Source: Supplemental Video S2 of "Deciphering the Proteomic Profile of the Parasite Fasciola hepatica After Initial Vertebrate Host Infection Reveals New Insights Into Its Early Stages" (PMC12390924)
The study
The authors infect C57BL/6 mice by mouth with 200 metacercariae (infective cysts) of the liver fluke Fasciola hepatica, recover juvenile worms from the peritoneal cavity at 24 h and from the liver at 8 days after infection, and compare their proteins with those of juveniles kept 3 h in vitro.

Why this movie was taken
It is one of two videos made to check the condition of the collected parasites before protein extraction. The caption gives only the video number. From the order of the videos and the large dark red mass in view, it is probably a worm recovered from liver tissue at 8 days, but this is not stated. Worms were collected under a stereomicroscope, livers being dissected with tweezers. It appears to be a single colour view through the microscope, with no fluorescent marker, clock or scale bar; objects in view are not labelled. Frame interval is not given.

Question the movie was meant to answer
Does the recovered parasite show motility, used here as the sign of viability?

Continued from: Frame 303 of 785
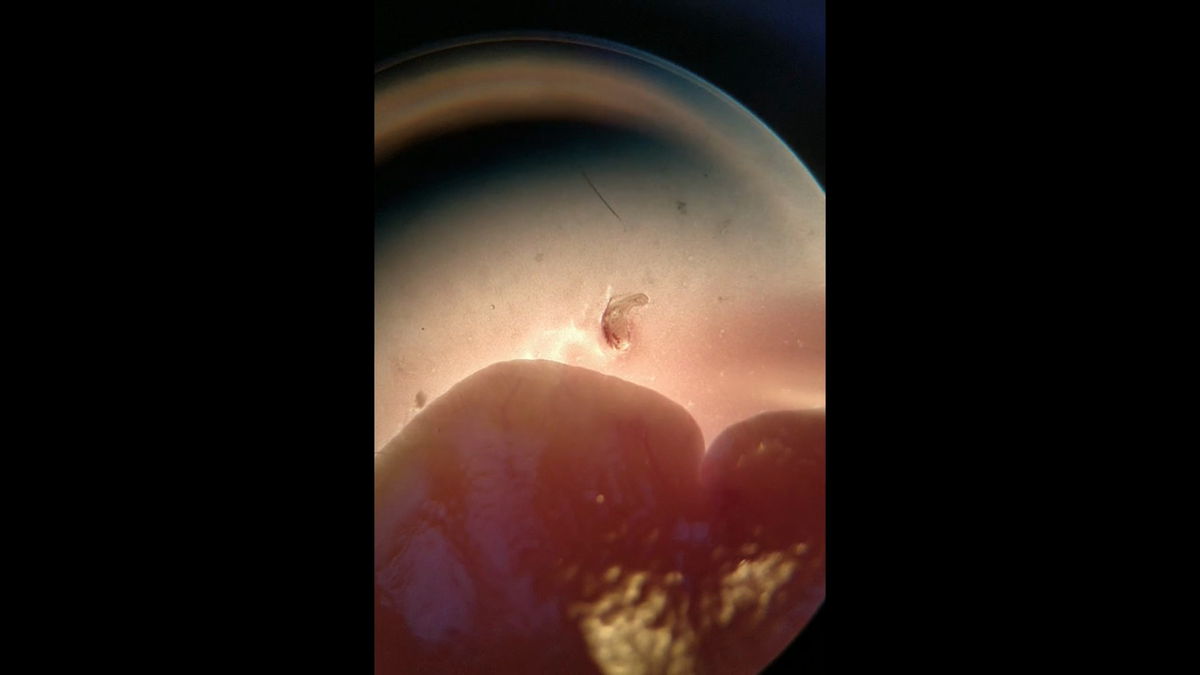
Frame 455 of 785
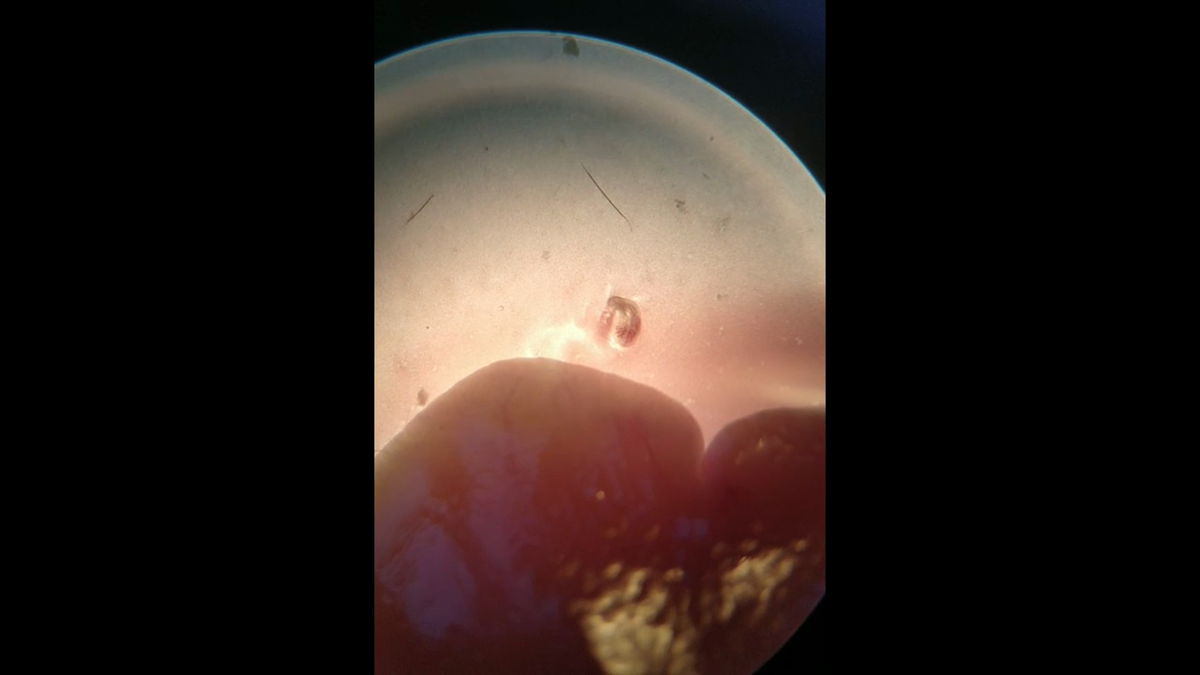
The worm holds its third reach briefly, then withdraws it, so extension again gives way to shortening. The arm thickens and draws in during the first third of the interval, leaving a compact oval. The worm then stays short, but its front does not rest: it swings over to the opposite side, passing through a rounded cap and ending bent across the top of the body as a blunt hook. Nearby debris stays almost in place.

Longitudinal muscle is probably shortening the whole body first, then pulling harder on the other side to carry the front across. This reversal within a contracted body looks like active control and not collapse.

As the oval opens, fine dark ribs spread from a pale midline on one side, with dark material in the rear and along the other margin. This is the same comb seen after the first contraction, and its return in a differently placed body favours branched caeca over chance creases. The body has also shifted sideways by perhaps a third of its contracted length. A reddish strip with glassy beads stays where the outer flank lay during the reach, and a bright gap opens between it and the worm. It is therefore not gut contents, but may be host debris, mucus or a fluid edge left behind. This small shift is not sustained crawling.

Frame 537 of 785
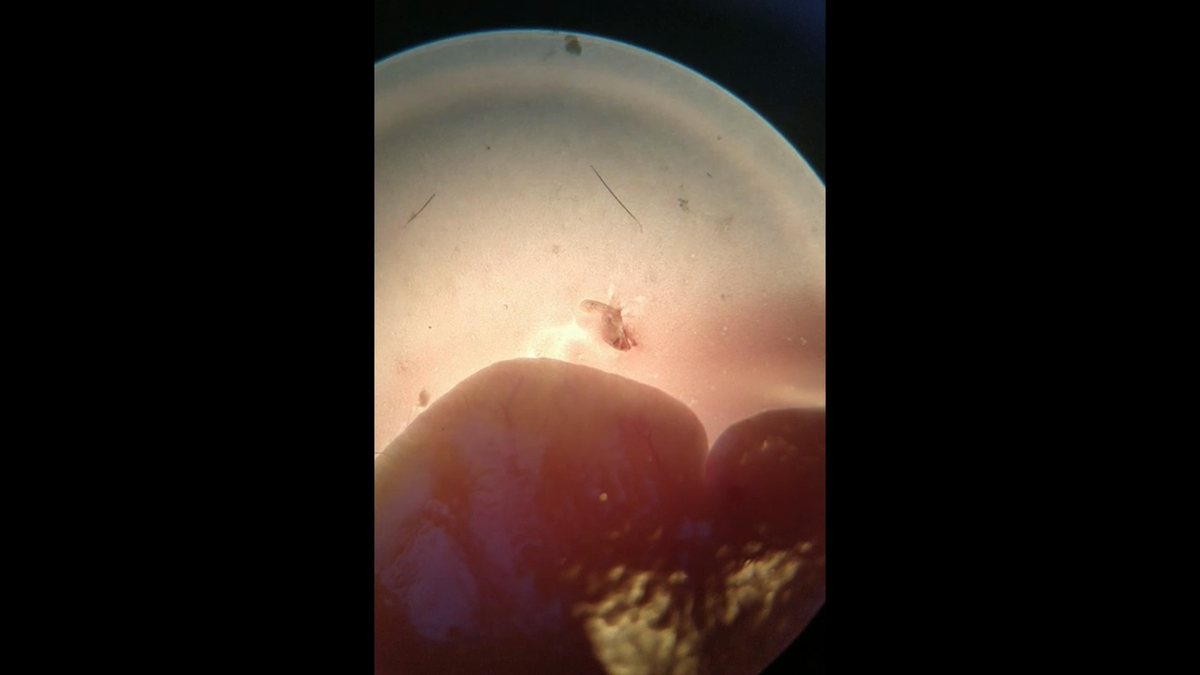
The worm leaves its compact phase by turning or folding its flat body, then makes a fourth reach. The oval first narrows quickly to a slim, dark-tailed wedge, while the blunt front tilts out to one side and lengthens more slowly into a rounded arm. The hind part stays wedge-shaped for a while, then broadens again late in the interval. The tip advances against a slight debris drift.

This time the rear moves too. As the wedge forms, the tail swings outward by roughly a quarter of the contracted body length, away from the advancing tip, so the worm lengthens at both ends; it then draws part of the way back. Narrowing of the hind part suggests that this leaf-shaped animal rolled partly onto its edge or curled its margins inward. Dorsoventral and diagonal muscles, known in flukes, probably help, with circular muscle extending the front.

The dark tail of the wedge fits two caecal halves seen stacked edge-on. As the hind part opens, dark reddish streaks fan toward its margin again, as branched caeca would. One dark spike remains outside the fan where the tail tip had been. No sucker is clearly resolved. The tail's swing shows that the rear is not fixed, yet the worm still has not crawled.

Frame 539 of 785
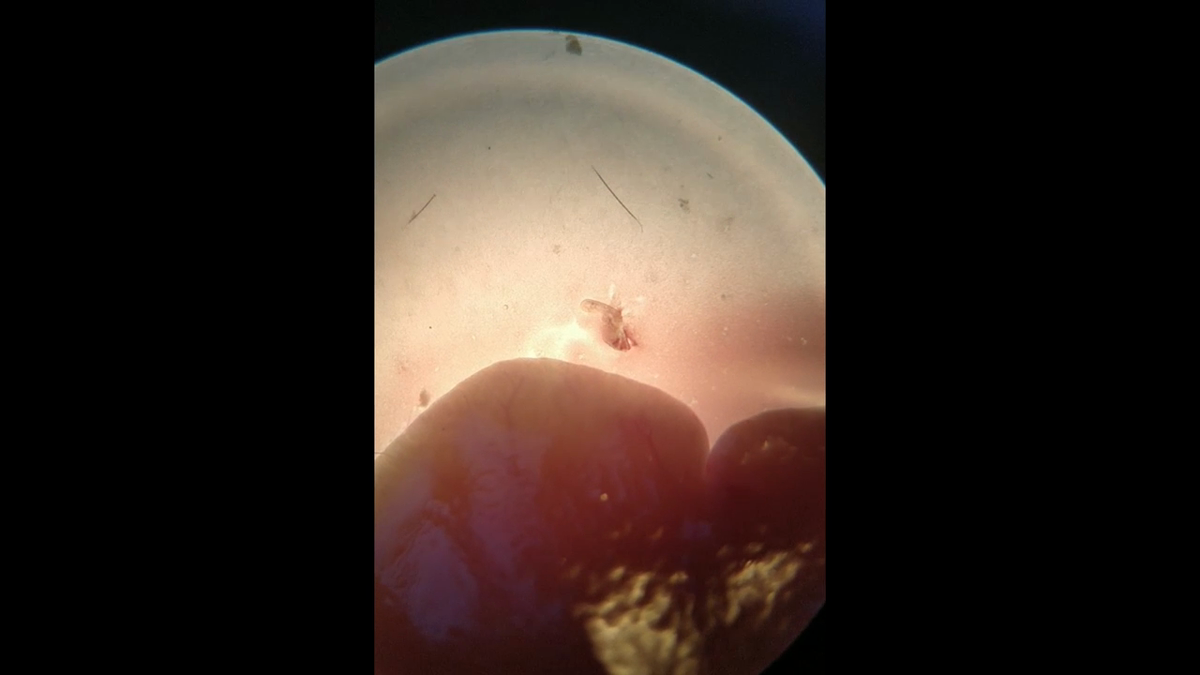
The worm holds its fourth reach, with almost no change in posture over these two frames. The rounded arm keeps its length and tilt, and the hind part stays broad, though it may still be spreading very slightly. Only the lighting changes, along with a debris shift too small to matter. As in the earlier two-frame pause, this interval is probably just too short for the worm's slow muscle strokes to show, so it counts neither for nor against viability. Circular muscle may still be holding the arm narrow, but the same view would fit a brief rest.

The dark reddish streaks fanning toward the hind margin keep their positions as the lighting changes, so they are probably part of the worm and not an effect of glare. That fits the branched caeca seen when the body lay open, although folds in the tegument would also stay put in a worm that is holding still.

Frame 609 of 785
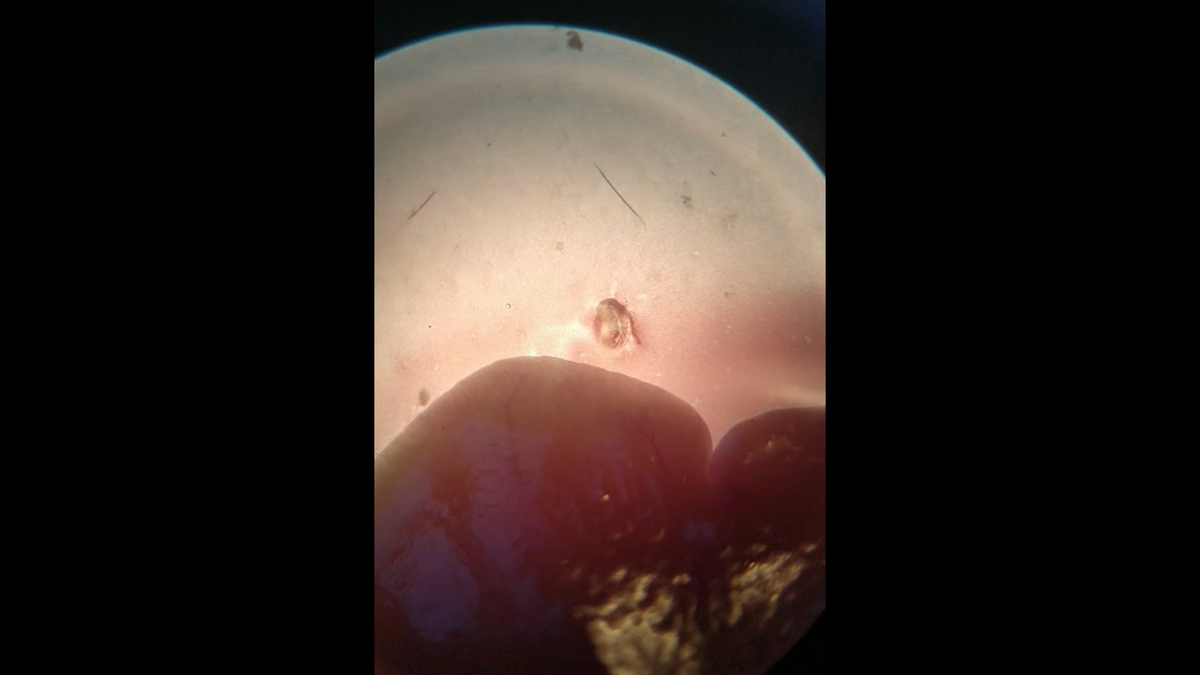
The worm withdraws its fourth reach and gathers into a compact oval. The arm changes little at first, then quickly shortens, thickens and draws in over the hind part, while the rear end draws in and shifts sideways in the opposite direction. After that the worm stays compact, with only slight changes in outline. Nearby debris shifts far less than either end, so this is the worm's own movement, and it repeats the reach and withdrawal seen three times before.

Longitudinal muscle is probably pulling both ends together as circular muscle relaxes, then holding the body short. The front may also curl under or over the body, because the oval now has a darker rim around a paler, speckled middle, as a cupped or folded flat worm might.

The fan of dark streaks narrows to a band between a pale midline and one margin, and the branches remain visible there, so they are still best read as caeca seen at a tilt. A dark strip stays outside that margin, its end fixed where the tail had rested as the worm draws away. It is therefore probably not gut, but a strand of mucus, host tissue or surface film. Repeated reaching and withdrawal still support viability, but the worm has not crawled.

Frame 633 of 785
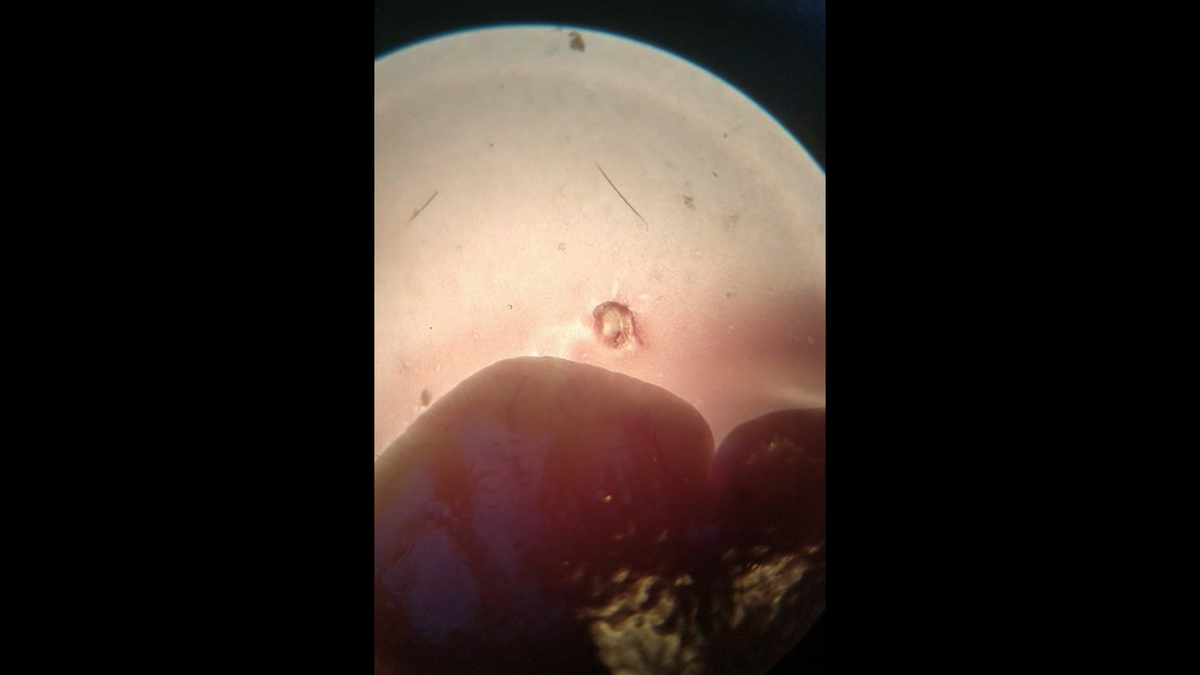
The worm stays contracted, but its front is active again: the rounded cap gradually flattens and turns sideways, ending as a small, blunt knob that overhangs the flank opposite the dark strip. The body becomes slightly shorter and rounder while the hind end stays near its place. The surrounding debris shifts together by only a small amount and keeps its layout, so drift cannot account for the new bend.

Longitudinal muscle on the knob's side is probably shortening more than on the other, curling the front while the rest of the body is held short. A similar bend came before the third reach, so this could be the start of another, but no arm has formed yet.

The dark rim now runs as an arch from the knob over the front toward the dark strip, around a paler middle. This supports the cupped or curled body suggested earlier, with the rim dark because tissue is thicker or overlapped there, although gut contents along the edge could add to it. No sucker is resolved.

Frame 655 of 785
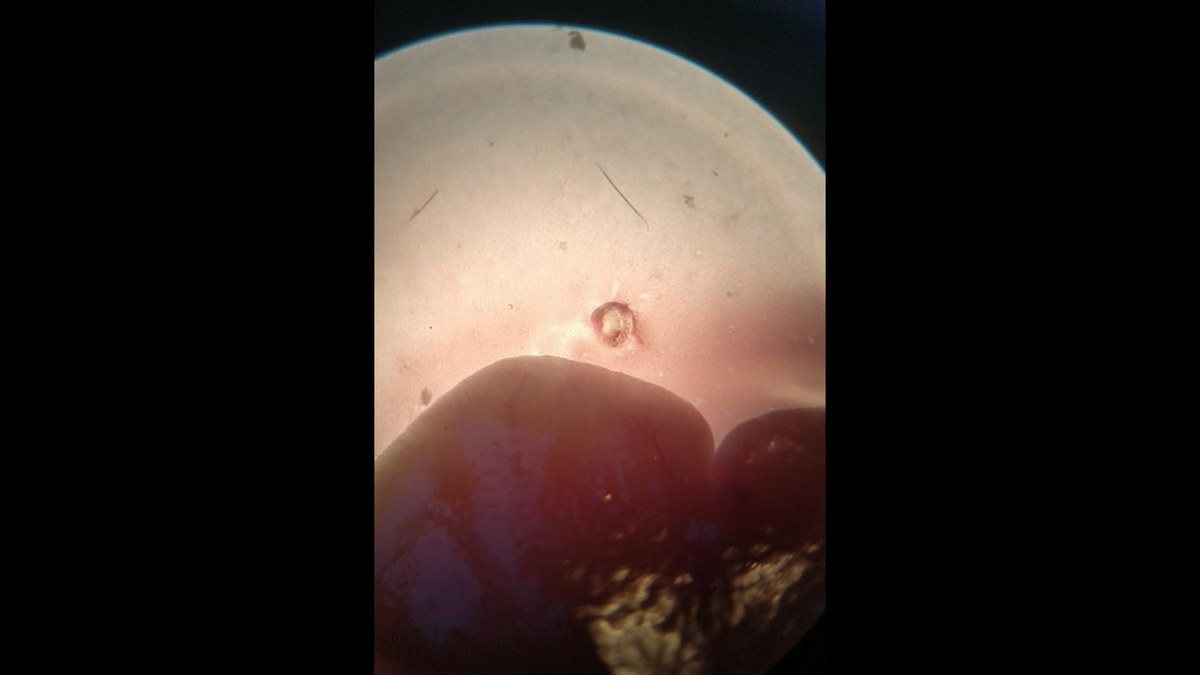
The worm stays contracted, and the bend that looked like the start of another reach has not become one. The small knob first pushes out a little as a pale, blurred lobe, by perhaps a tenth of the body's length, then curls back toward the flank and broadens into a smooth, dark shoulder, leaving the oval rounder. The change is slow and slight, but the surrounding debris barely moves and the hind end keeps its place, so the worm is probably reshaping itself.

A weak circular-muscle squeeze probably started the push and gave way, with longitudinal muscle still holding the body short while the front curls against or over the flank. Starting and stopping in this way suggests that bending can continue without a full extension. A small roll, or the tip lifting out of focus, could also shape what is seen.

The dark rim is now thickest at the shoulder, which fits overlapped tissue there. Fine dark streaks run from the pale midline toward the opposite margin, in the same comb as when the leaf lay open, so caecal branches are more likely than folds. The dark strip beyond that margin stays where it was.

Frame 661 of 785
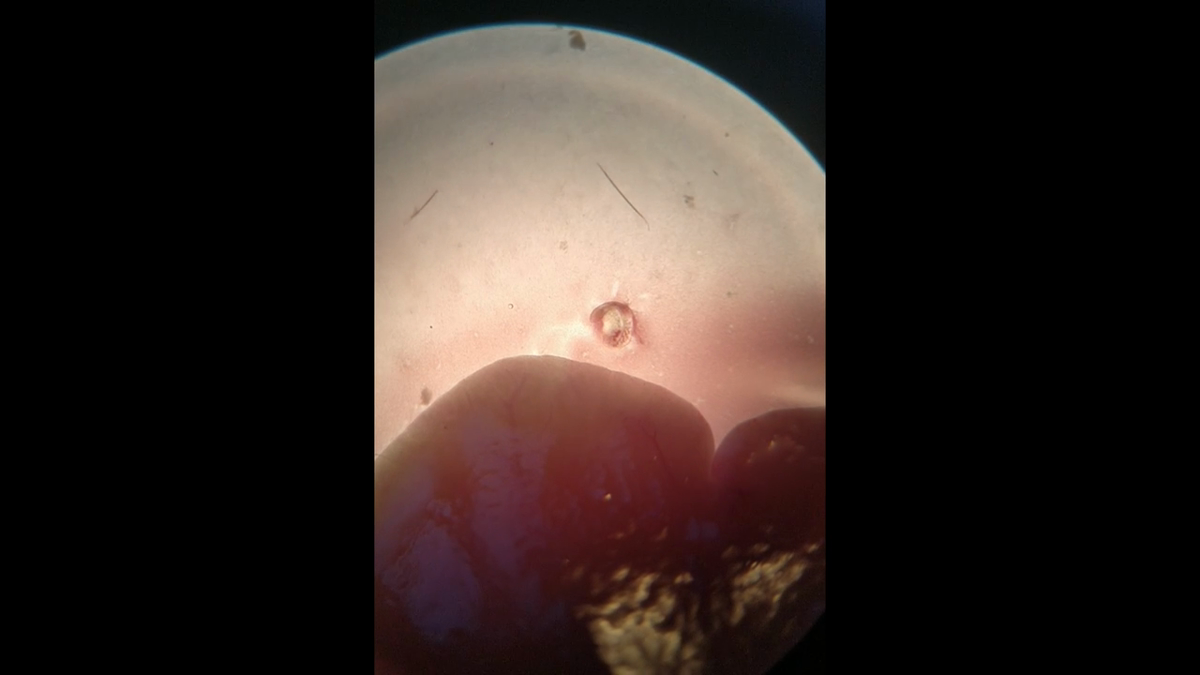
The worm holds its contracted, curled posture, with no clear change over these six frames. The body stays a compact oval, and the front remains folded against the flank as a dark shoulder. The shoulder's edge may project very slightly more, but the difference is too small to count as a new bend or the start of a reach. Longitudinal muscle is probably still keeping the body short, although a resting worm left curled after its last stroke would look the same. As in the earlier short pauses, so little time says nothing against viability.

The thick rim, the pale middle and the fine streaks toward the opposite margin all keep their places as the lighting dims, so they probably belong to the worm and are not glare. That fits the overlapped, cupped body proposed earlier, with caecal branches showing where the body is thin enough to see through.

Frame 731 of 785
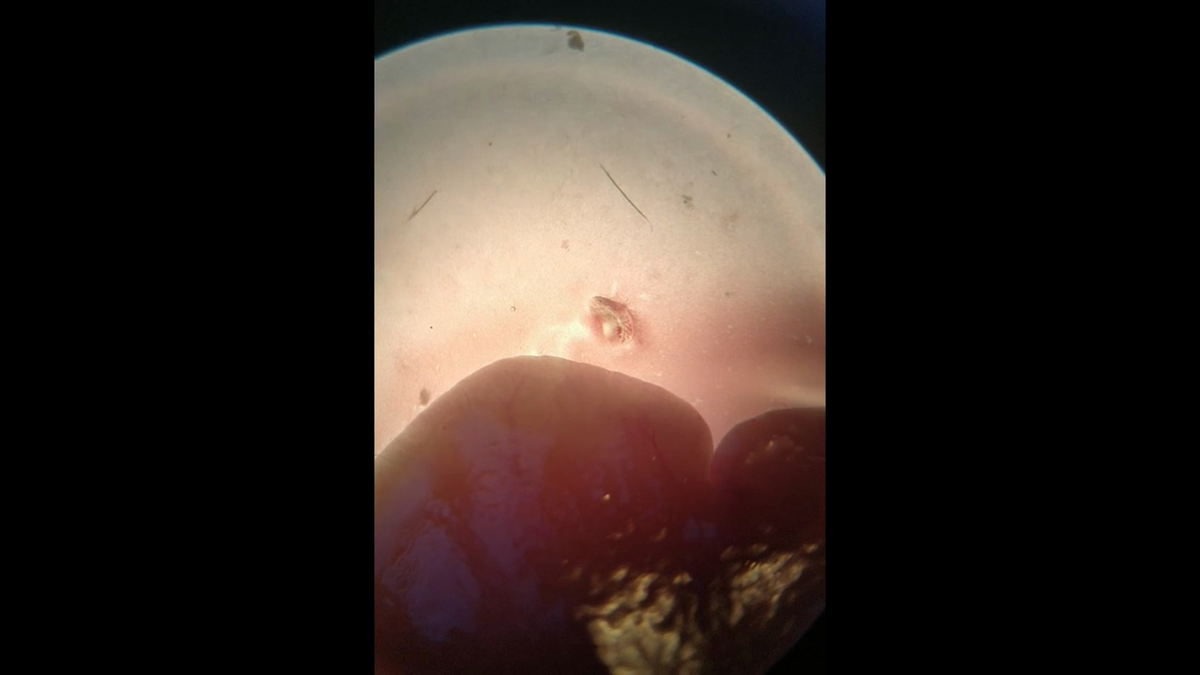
The worm uncurls its front and makes a fifth, shorter reach. It changes little at first; then the dark shoulder pushes out sideways as a blunt lobe and lengthens into a stubby arm, reaching about a fifth of a body length further out before it slows. The arm then swings away from the tissue and widens at its base, leaving the body a tilted wedge. The rear stays near its place, and debris shifts too little to explain the swing.

Circular muscle is probably squeezing the front outward, then longitudinal fibres on the outer side shorten to turn it. The long curl therefore looks like a pause before the reach and not the end of activity.

As the front unfolds, the dark rim on that flank opens, supporting overlapped tissue as its main cause. A smooth pale patch persists in the rear half. It is about twice as wide as the ringed disc seen earlier, has no rim or dark centre, and lies beside the caecal branches, so it is not a good match for the ventral sucker; a bulging or thinner part of the body is more likely. The branches on the other side of the midline stay distinct. Renewed reaching after a long contracted phase further supports viability, still without crawling.

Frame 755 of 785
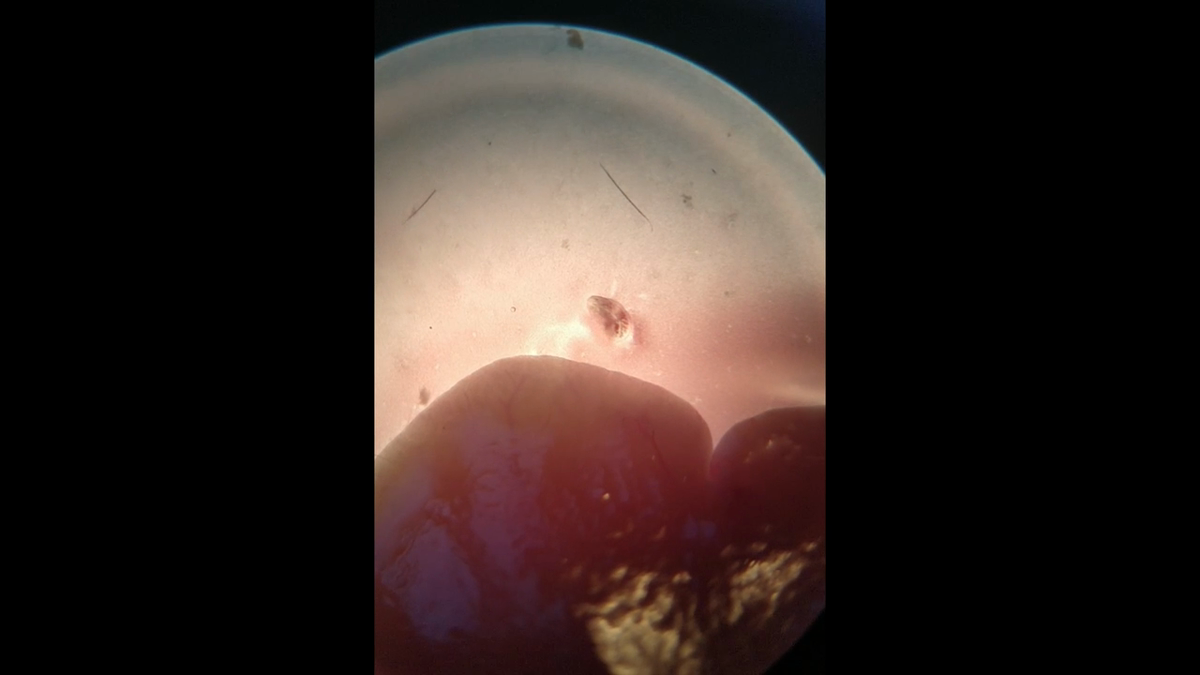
The worm stops reaching and evens out its body, with the short arm thickening and merging into the rear to make a smooth, tilted oval. The front becomes rounder and darker, and its tip stays about as far out, so most of the shortening comes from behind: the hind margin draws in by roughly a tenth of the body's length and a bright gap opens where it had rested. The change is gradual and nearby debris hardly moves.

Circular muscle is probably relaxing along the arm, letting tissue spread back into it, while longitudinal muscle shortens the rear. The body is also rolling. The pale midline moves from one side to the middle, the branched streaks stay on one half, and the smooth pale patch on the other half darkens and disappears as that half fills with dark material or tilts away from the light.

A patch that vanishes in this way is more likely to be a bulge or thin area than an organ, which fits its poor match to the ventral sucker. The darker front fits thicker tissue, or gut contents returning, though dimmer light adds to it. The worm still has not crawled.

